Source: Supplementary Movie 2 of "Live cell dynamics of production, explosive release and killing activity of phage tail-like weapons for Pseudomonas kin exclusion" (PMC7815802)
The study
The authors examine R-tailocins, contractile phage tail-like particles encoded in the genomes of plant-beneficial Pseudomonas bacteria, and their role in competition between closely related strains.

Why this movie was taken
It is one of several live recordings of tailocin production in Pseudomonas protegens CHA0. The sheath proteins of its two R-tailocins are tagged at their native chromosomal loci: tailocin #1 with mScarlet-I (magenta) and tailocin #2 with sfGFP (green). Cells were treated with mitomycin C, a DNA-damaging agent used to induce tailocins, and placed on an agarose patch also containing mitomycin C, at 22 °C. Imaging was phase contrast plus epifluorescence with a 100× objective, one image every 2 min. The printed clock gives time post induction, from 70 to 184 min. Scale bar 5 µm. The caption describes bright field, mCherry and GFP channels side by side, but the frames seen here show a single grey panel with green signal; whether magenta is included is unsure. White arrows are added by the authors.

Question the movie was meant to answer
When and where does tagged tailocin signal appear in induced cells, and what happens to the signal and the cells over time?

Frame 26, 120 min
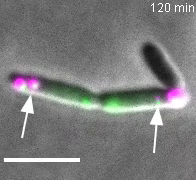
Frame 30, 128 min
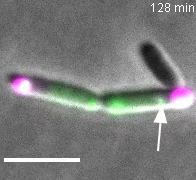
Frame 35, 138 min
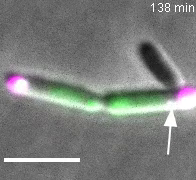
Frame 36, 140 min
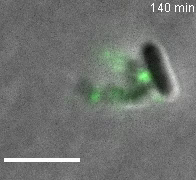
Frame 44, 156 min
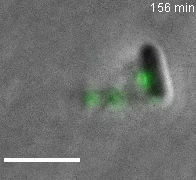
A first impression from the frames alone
Dense tailocin #1 clusters disperse within one 2 min interval while compact tailocin #2 patches stay. Frames: the saturated tailocin #1 masses present at 138 min are absent at 140 min and do not return, while several compact tailocin #2 patches survive to the end. Known: a free particle of tailocin size diffuses many micrometres per minute in fluid, so dispersal only requires that the masses were not glued together. Inference: the tailocin #1 mass behaved as a crowded but unbonded pool held by cell geometry or cytoplasmic crowding, whereas part of tailocin #2 was aggregated or attached. Two related particles from one cell would then differ in how well they are released, so one lysis event could deliver them over different ranges.

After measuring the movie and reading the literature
Hidden red signal undermines an apparent release difference
When these bacteria burst, most of the red-tagged tailocin scatters within two minutes, but the movie's display hides faint red signal, and in other bursts some of both tailocins stays behind, so a difference in release between the two is not established.

First, what could not be tested: no supplied movie swaps the tags through lysis, and the main movie is saturated before the burst and clipped after it. No measurement here gives true retained fractions.

The two end-to-end producers burst between 138 and 140 min. As displayed, the magenta masses (tailocin #1) drop to zero and never return, while three green patches (tailocin #2) persist. That much is right.

The conclusion that #1 leaves while #2 stays does not follow. After lysis the magenta background has no noise, so faint signal is being clipped. Supplementary Movie 3 shows the same cells at the same minutes with enhanced brightness. A magenta plume surrounds the burst at 140 min and is spread flat by 142 min, so dispersal is real. But red excess also lies on 3 of 3 green patches, 110-129 grey levels against 17 nearby, in a range that Movie 2 mostly cannot display. Isolated green specks carry about 30% red, so crosstalk may explain much of that patch red. For these two cells, retained #1 is therefore possible, not proven.

Other bursts show that #1 can stay. In Movie 1 a red remnant lies about 2 um from the green one for 26 min. In Movies 4 and 5, where channels are separate, some #1 signal remained in 6 of 6 lysis steps. The comparison between tailocins is mixed: #2 was kept more in 4 of 6 (71 v 44, 49 v 26, 64 v 51, 48 v 46%) and less in 2 of 6 (57 v 63, 48 v 79%). Capping bright pixels did not alter the order. The majority goes against my reading, and the Movie 5 debris is mainly green, so I leave a true difference at about 20%. The regions contain neighbours, two steps share one pair, and the gains are unknown.

My reading, about 70%: lysis scatters much of both and leaves some of both in debris, with display making the contrast look absolute. That the #1 mass was not irreversibly bonded is inference; phage aggregates dispersing into clouds at lysis are already published. What holds the remnants is untested. Any difference would apply only to tagged particles, since the tag shortens #1 from 158 to 102 nm and weakens killing.

The source paper reports the ejection and illustrates this burst in Fig. 4c, drawing a magenta plume and mainly green ghosts, without measuring or discussing a difference in the passages read. Interest is low.

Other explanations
1. #2 is truly retained more than #1 (about 20%). For: 4 of 6 lysis steps, three of them clearly; about 160 magenta objects against few real green ones across Movie 3. Against: 2 of 6 reversed; channel gains unknown and exposures unequal (500 or 300 v 100 ms); the Fig. 4 legend attributes the background rise, particularly 142-184 min, to out-of-frame producers.
2. Patch red in the main cells is all sfGFP crosstalk, so #1 really left these two cells (about 30%; overlaps with 1 and with the best explanation). For: near-constant 0.3 red/green in isolated Movie 3 specks. Against, in other cells only: separate red remnant in Movie 1, low-red bright green pixels in Movie 5.
3. Tag effect (can coexist). mScarlet-I-tagged #1 is 102 nm against 158 nm native and kills less; tagged #1 and #2 are then nearly equal in length (102 v 105 nm). Native behaviour is untested.
4. Bleaching, focus or splice (under 5%). The Movie 3 plume at the same minute shows material leaving.

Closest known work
Nearest: PMC7815802 (opened, source), the same burst in the same cells; dispersal reported, retention per tailocin not quantified in passages read.
PMC12055606 (opened, Phollow): mitomycin-induced P2-like phage forms multivirion aggregates that quickly disperse into clouds at lysis. Same behaviour as the #1 mass; differs in being a phage, in E. coli, one particle type.
PMC4834629 (opened): explosive lysis by the pyocin-cluster endolysin; tailocins not imaged in passages read.
PMC10847046 (opened): Yersinia ghosts packed with Tc toxin before final lysis; different complex.
PMC9213528 (opened): tailocin #1 uses Pf-5 O-antigen; no release imaging in passages read.
Left as new: only an unproven hint (4 of 6 steps) of unequal retention.

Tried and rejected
Bleaching or dropped channel: rejected, plume in Movie 3 at the same clock. True retained fractions in the main cells: abandoned, both channels saturated before lysis and floor clipped. Gain ratio of Movies 2 and 3: estimates drifted from 15 to 2, so only a floor is quoted. Crosstalk: not excluded for the main patches; rejected for Movie 1, and strong crosstalk rejected for Movie 5; Movie 4 uninformative, as red rises with green (2nd percentile 44-56 in bright green pixels). Far specks by colour: weak evidence, gains differ; automatic green specks with negative red are background drift. Literature searches found no report of unequal retention of two tailocins.

